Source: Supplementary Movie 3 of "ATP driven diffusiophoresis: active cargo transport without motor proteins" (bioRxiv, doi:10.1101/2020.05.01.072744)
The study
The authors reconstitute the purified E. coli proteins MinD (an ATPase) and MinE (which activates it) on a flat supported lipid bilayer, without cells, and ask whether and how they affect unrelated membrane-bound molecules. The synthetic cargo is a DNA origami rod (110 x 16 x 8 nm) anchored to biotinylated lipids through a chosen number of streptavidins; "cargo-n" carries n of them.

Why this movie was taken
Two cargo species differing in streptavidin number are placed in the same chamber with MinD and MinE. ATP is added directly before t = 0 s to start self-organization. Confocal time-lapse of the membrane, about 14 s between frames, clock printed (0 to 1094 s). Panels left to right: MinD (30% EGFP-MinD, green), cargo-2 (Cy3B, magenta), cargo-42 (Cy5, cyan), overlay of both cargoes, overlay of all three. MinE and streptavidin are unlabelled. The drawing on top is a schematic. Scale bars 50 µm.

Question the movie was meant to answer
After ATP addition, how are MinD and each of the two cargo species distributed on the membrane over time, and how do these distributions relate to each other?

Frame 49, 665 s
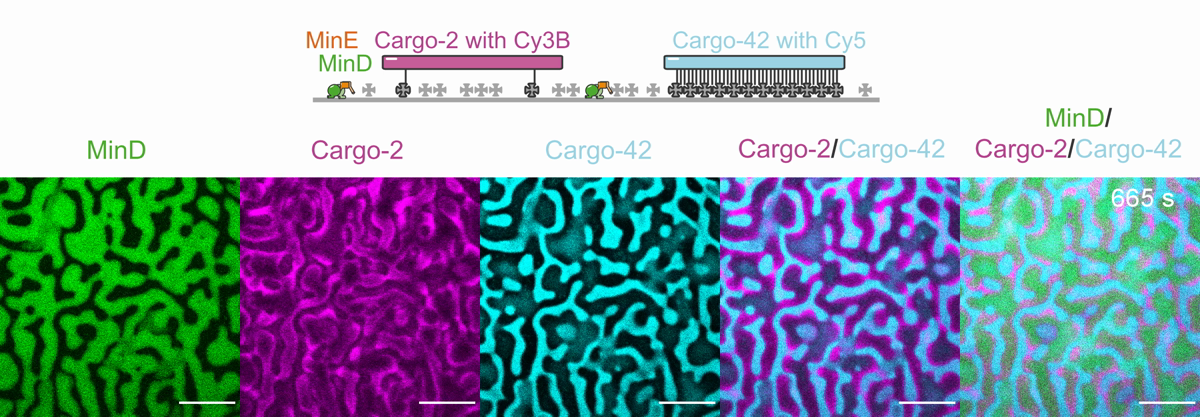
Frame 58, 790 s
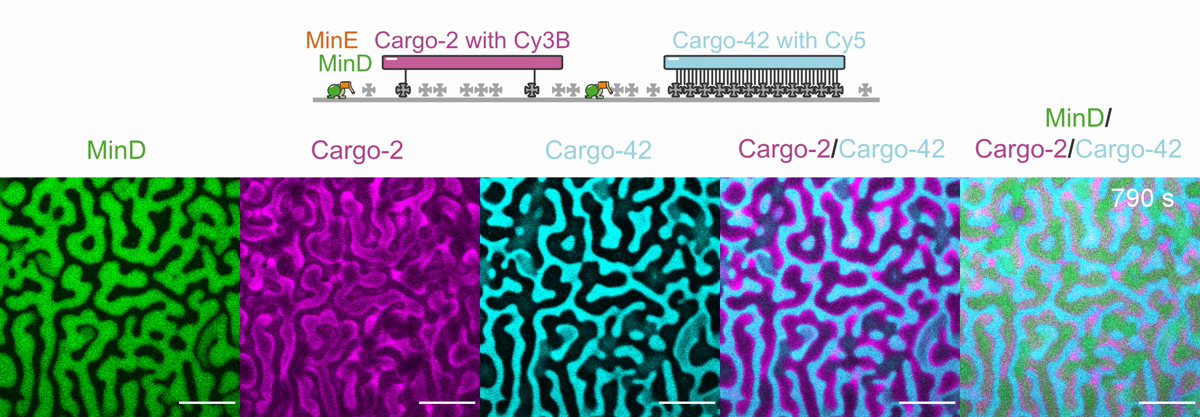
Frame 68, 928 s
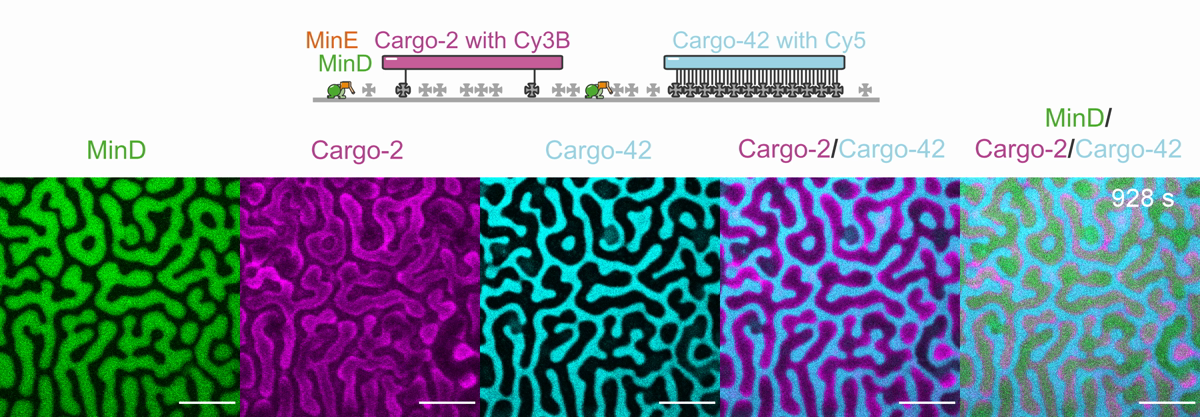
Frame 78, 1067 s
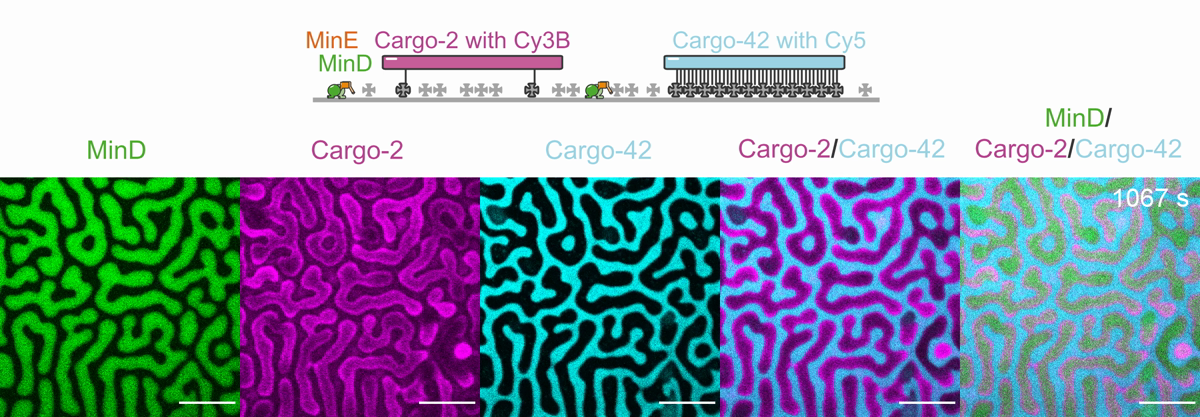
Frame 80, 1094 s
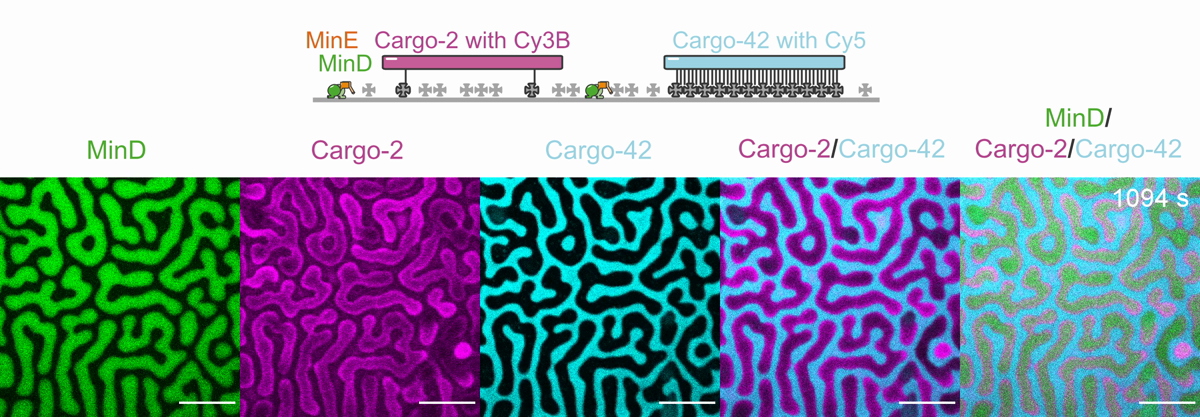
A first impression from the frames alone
Cargo-2 is concentrated into a compact core beneath a MinD island that never clears, inside a closed cargo-42 ring. Seen: from about 776 s a gap moves inward and shrinks a MinD domain to an island. Cargo-2 beneath it more than doubles between 790 and 928 s, becomes the brightest cargo-2 spot in the field and persists to 1094 s, while cargo-42 fills the ring-shaped gap. Known: dense MinD usually depletes lipid-anchored bystanders, and cargo-2 avoided MinD early in this movie. Inference: the cargo-42 ring acts as a closing fence that compresses the weakly anchored rods against MinD. If so, two bystanders plus a moving pattern can concentrate a molecule where MinD is high. Alternatives are cargo-2 aggregation or immobilisation at a membrane defect.

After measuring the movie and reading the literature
Shrinking protein island concentrates its trapped DNA-rod cargo
When a patch of the bacterial protein MinD was cut off and shrank inside a ring of heavily anchored DNA rods, the lightly anchored rods inside stayed about constant in amount and became denser; one neighbouring patch that grew was diluted, and one short-lived patch did not follow the rule.

Not tested, first: there is no bleaching and no removal of cargo-42 in this chamber, so the fence is inferred; and one of four usable islands did not obey the rule below.

Late in the movie a MinD domain at lower right is cut off and shrunk as a C-shaped MinD band grows inside a cargo-42-filled gap. The first reader saw cargo-2 gather into a bright core under the surviving island. That is real: central cargo-2 rises 2.5-fold between 790 and 928 s and stays high.

The reader proposed integrating cargo-2. From frames 57 to 62 area fell by over a third, density rose from 0.96 to 1.53 and the integral stayed at 494-529. After closure, area fell from 248 to 159 px, density rose from 1.78 to 2.91 and the integral went from 710 to 688. The process is an iris: a bright rim round an empty centre contracts and also densifies, which overlap of unchanged rims cannot give.

I then tested every closed island that changed area by more than 15%. Three of four kept their cargo-2, including one that grew from 258 to 432 px and was diluted. The fourth, before it re-merged, gained 21%. MinD in the three scaled with area, as expected for a protein exchanging with solution, so the measure can fail. With cargo-2 alone, only 8 of 102 islands in Movie 2 and 0 of 2 in Movie 1 looked conserved. Nearly all those controls come from a MinE-addition movie, so conditions differ. MinD areas born late in former cargo-42 gaps also stay poor in cargo-2, 0.46 against 1.31.

Two corrections. Lying under MinD is not peculiar to this core: with cargo-42 present cargo-2 generally sits along and within MinD domains. And 'compressed against MinD' goes beyond the data; 'retained in a shrinking area' is enough.

The paper plots the core in Fig. S6 without comment, and Fig. 4b holds a similar disc. Its model lets cargo relax fully to an imposed MinD profile; the old-new difference suggests that it had not relaxed between domains within this movie. The nearest opened earlier result is streptavidin swept by MinDE waves into MinD-poor places: a known kind of transport with the opposite destination.

Limits: one field, one strong case, compressed 8-bit video, clipped core pixels, and a neck leaving the image until frame 63. Next: bleach core and band separately, use raw data from the three repeats, and titrate cargo-42.

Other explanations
Aggregation (about 4%): the core is smooth, starts as a moving rim, resizes with its island and gains no integral. No bleaching test.
Membrane defect (about 3%): the site is empty of cargo-2 at frame 53.
Rim overlap in a small island without trapping (about 8%): fits the filling centre, but the rim itself densifies nearly threefold and islands of 155-300 px range 0.72-2.91, some touching an edge.
Local equilibrium with MinD: old and late-born areas of similar MinD hold 1.31 and 0.46. Slow equilibration, not a lasting barrier, remains open.
Inflow through the neck before frame 64: it leaves the image and cannot be excluded; the flat integral in frames 57-62 argues against a large one.
Binding from solution: SI calls detachment negligible.
Crosstalk or dye: cargo-42 is low in the core; sorting survives dye swap (S7).
Extra MinE, not missing cargo-42, explains the control difference: possible, since 102 of the 104 cargo-2-alone islands come from the MinE-addition movie.

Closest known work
Nearest opened: source preprint 10.1101/2020.05.01.072744, same experiment: size sorting and cargo-2 framing. Left as new: cargo-2 amount retained per closed island (3 of 4) and density that depends on domain history.
PMC6158289 (opened, passages): MinDE waves as a moving diffusion barrier sweep lipid-anchored streptavidin into MinD minima, wave collisions and spiral edges. Same: a moving pattern concentrates a bystander. Differs: there MinD is the barrier and cargo ends where MinD is low; here cargo is held within a MinD-rich island.
PMC10689845 (abstract only): lipid-anchored proteins partition dynamically in cells; abstract names no closed ring.
PMC6102267 (abstract only): liquid flow accumulates membrane-anchored molecules.
Any later journal version did not surface in my searches and was not read. Searches: checks.

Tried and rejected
Went against the reading: the frame 46-51 island (560->680); a density slope of -0.71 where -1 is expected; without margin two islands gain 11-15%; the core's 15% loss from frame 54; 8 of 102 cargo-2-alone islands also looked conserved. Whole-domain MinD coverage at frame 50 does not predict cargo-2 (rho 0.24, p 0.23, n=27); only the pixel-wise birth-time split does, and last-frame births mix with still-clearing gap.
Technical: simple thresholding merges the core with the C-band before frame 63, so watershed was used for 53-62; it failed to label the core from 63, where thresholding was used. The second shrinker could be followed from a fixed point in two frames only, so the overlap tracks are used. Five other tracked islands changed too little to test. A check failed on an import.

